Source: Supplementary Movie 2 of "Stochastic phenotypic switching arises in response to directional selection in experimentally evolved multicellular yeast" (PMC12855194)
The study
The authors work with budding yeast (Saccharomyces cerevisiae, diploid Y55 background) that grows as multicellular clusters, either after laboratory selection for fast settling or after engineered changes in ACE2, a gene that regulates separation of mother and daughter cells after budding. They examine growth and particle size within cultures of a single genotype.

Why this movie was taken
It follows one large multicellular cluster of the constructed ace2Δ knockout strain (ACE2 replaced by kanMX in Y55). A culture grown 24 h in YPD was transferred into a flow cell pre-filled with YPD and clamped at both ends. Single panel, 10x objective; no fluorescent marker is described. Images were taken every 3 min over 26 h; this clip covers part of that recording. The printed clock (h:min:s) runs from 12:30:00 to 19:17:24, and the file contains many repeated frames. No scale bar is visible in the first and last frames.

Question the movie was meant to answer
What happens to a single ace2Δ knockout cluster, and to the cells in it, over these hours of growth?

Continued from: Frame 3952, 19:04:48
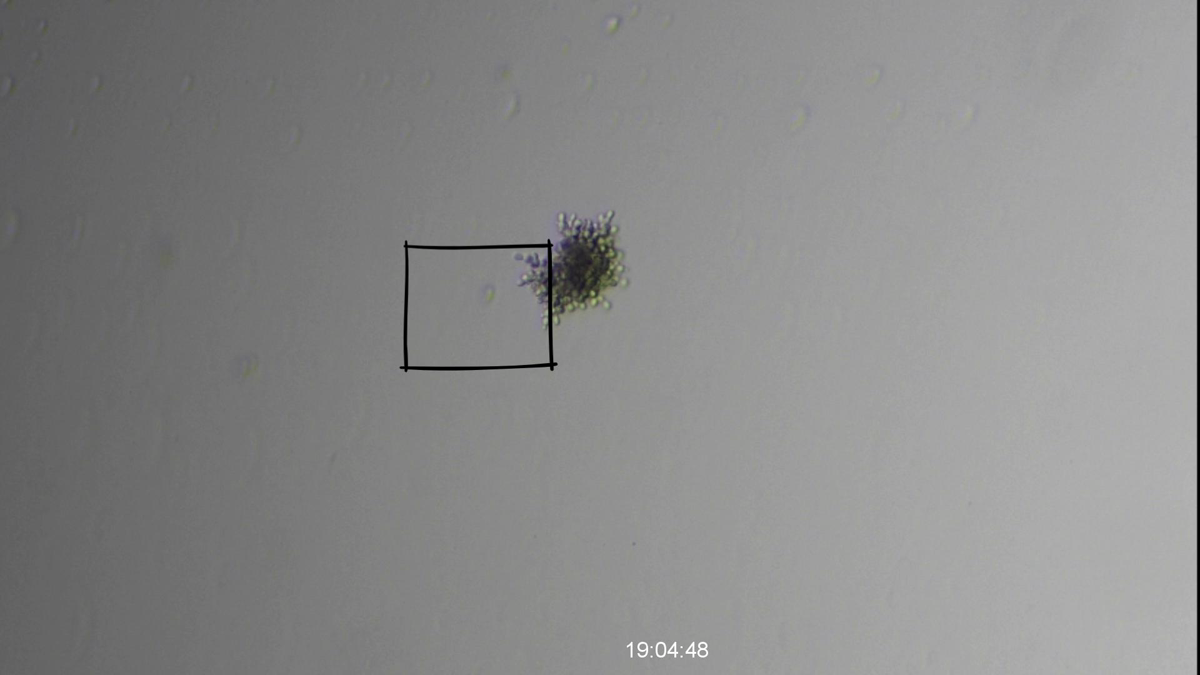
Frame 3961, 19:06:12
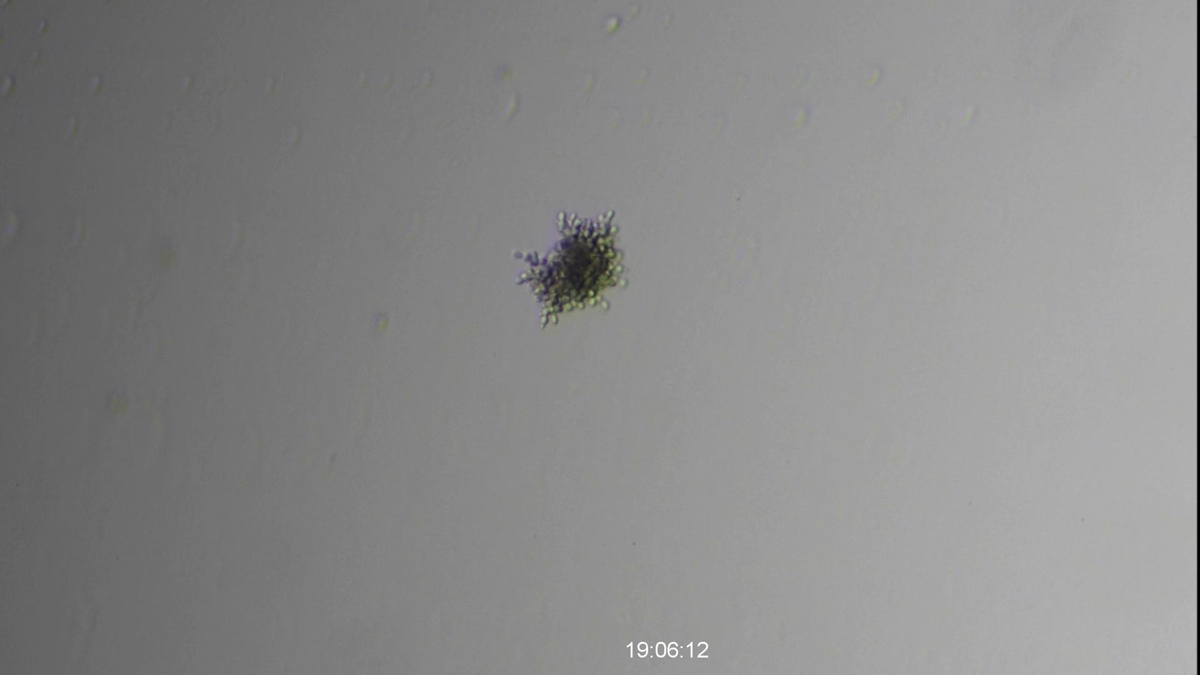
The second small group is now clearly free of the main piece and carried along the same path as the first. In the one new exposure of this interval it moves outward by about a cluster width, while the first group advances slightly further on a nearly parallel heading. Shared direction with slightly different speeds is what flow would give two passive bodies at somewhat different depths. The main piece barely turns or shifts, so it probably rests in slower fluid near the chamber floor.

Traced back by the same step, the second group would have lain over the main piece one exposure before it appeared. That fits release, though it could instead have passed above or below the cluster. No third group appears, so the losses are not yet a continuing stream.

With the authors' box gone, the branches below the concavity show no obvious gap; losing a few cells could easily be hidden there. The surviving bud-neck walls still hold the rest together, and the interval is too short to judge budding.

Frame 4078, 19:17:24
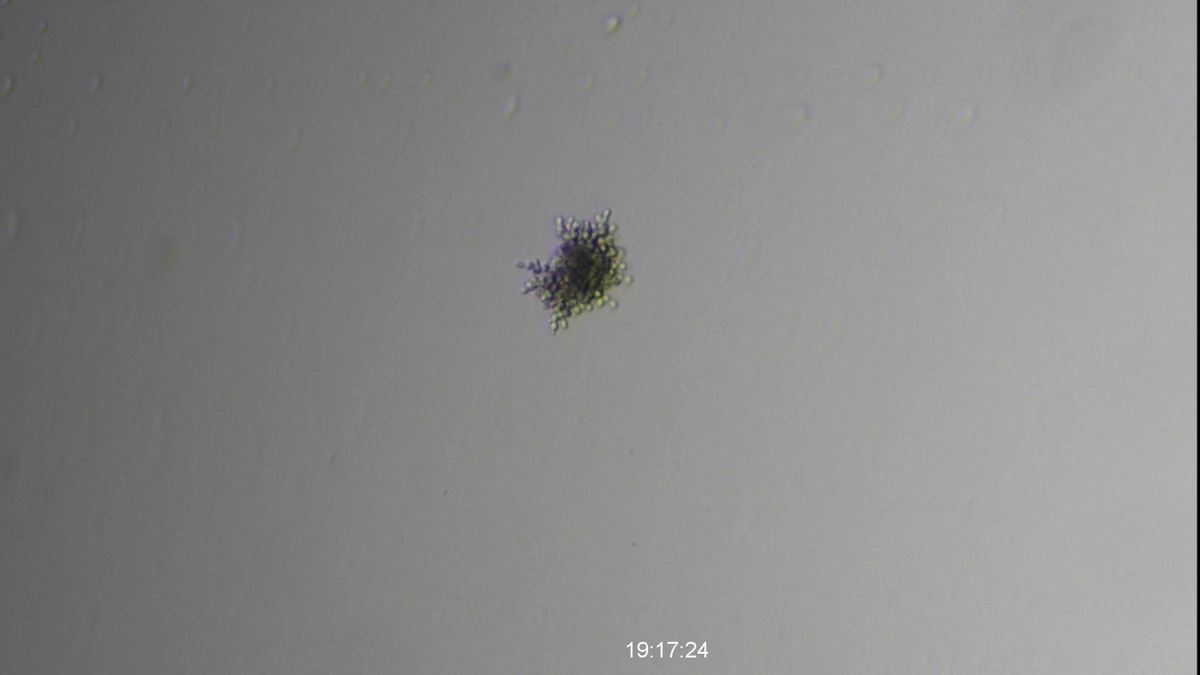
The remaining piece sheds no further visible group in these 11 minutes, so its two probable losses were a brief episode and not the start of disintegration. Both small groups keep drifting outward. The first has reached the field edge by 19:09:42; the second moves on by about two cluster widths in two steps and is gone by 19:15:18. Their cells' viability and regrowth therefore cannot be followed.

The main piece turns about 7 degrees as a rigid body, almost all by 19:09:42, then holds nearly still, so the surviving bud-neck walls still carry load. Its size changes by only about 1% in this short time, but the small bud on the outermost cell at the far end has become distinct, so budding continues.

Over the whole clip, the cluster loses pieces, one large and two small, and the remainder regrows. Since just after the fracture it covers about half again as much area and blocks about twice as much light, so it has roughly doubled its cell material in six hours, regaining nearly what the intact cluster had at the start. That is slow beside a 90-minute cycle, but it means crowding from new growth remains a possible contributor to the late losses, alongside flow, weak links and dying cells.

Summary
Without Ace2, daughter-specific septum digestion is impaired, so daughters stay attached at the bud neck and form a branching cluster whose integrity depends on those links. The intact cluster turned as one body from 12:30 while slowly gaining material. Between 13:02:12 and 13:03:36 it most likely broke near its middle: the piece left in place blocked about 44% of the parent's light and the out-of-focus piece beside it about 58%, together matching the whole. The drifting piece was gone by 13:07.

The remainder rocked for six hours in weak flow with its main branches attached, and it grew. From 13:07 to 19:17 its projected area rose by about half and the light it blocked about doubled. Buds at its projecting tips appeared, filled out over two hours or more, and stayed attached. Two groups of a few cells were probably shed at about 18:54 and 19:03 and drifted off.

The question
The movie answers it largely. The cluster fragments into two large multicellular pieces (13:03:36, boxed at 13:04:18) and later probably sheds two small groups (18:54–19:06), while the remainder holds together; the authors' legend reads these the same way, with the clock as hours of growth. Loss of material balanced by the drifter supports the fracture well. The origin of the small groups rests on their first appearance against the branches, their outward paths and the absence of anything approaching from upstream.

Cells in the remainder keep dividing slowly. Buds can be followed at the chain below the concavity (from about 14:47), at the opposite tip (from about 15:00) and at the far end (from about 15:50). Cell material doubles in about six hours on average: about four hours around the fracture, and mostly six to eight later. Light blocked is only a rough measure of cell material, and tilt added a step at about 17:50. Viability, division inside the opaque core, the force behind each break and the fate of released pieces are not shown.

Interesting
First, the losses differ greatly in size: more than half a cluster, then a few cells. In a tree, severing a central link gives two similar clusters, while severing a peripheral one frees few cells (PMC4168977), so link position could set offspring size. Confidence is moderate to high for the large loss, moderate for the small ones. Calcofluor-stained clusters imaged in 3D before and after breakage would test this.

Second, growth is slow and slackens. Lack of Ace2 is an unlikely reason, since ace2 and ACE2 strains did not differ significantly in doubling time in one tested (cln3) background (PMC13278735). The chamber is closed, and in the authors' companion movie of an evolved strain a cluster gains material for about 13 hours and then stops. Nutrient depletion is therefore a plausible cause, with a starved or quiescent core as an alternative. Confidence is moderate. Perfused and clamped chambers could be compared using a histone marker and viability dye.

Third, both small groups appeared beside the branches below the concavity, nine minutes apart, and the cluster jerked briefly as the first appeared. A flow pulse acting on weak links, crowding, dying cells or residual septum digestion could explain this, as could passing fragments. Confidence is low. Tracer beads, controlled shear, a death dye and CTS1 deletion in ace2Δ would help separate these.

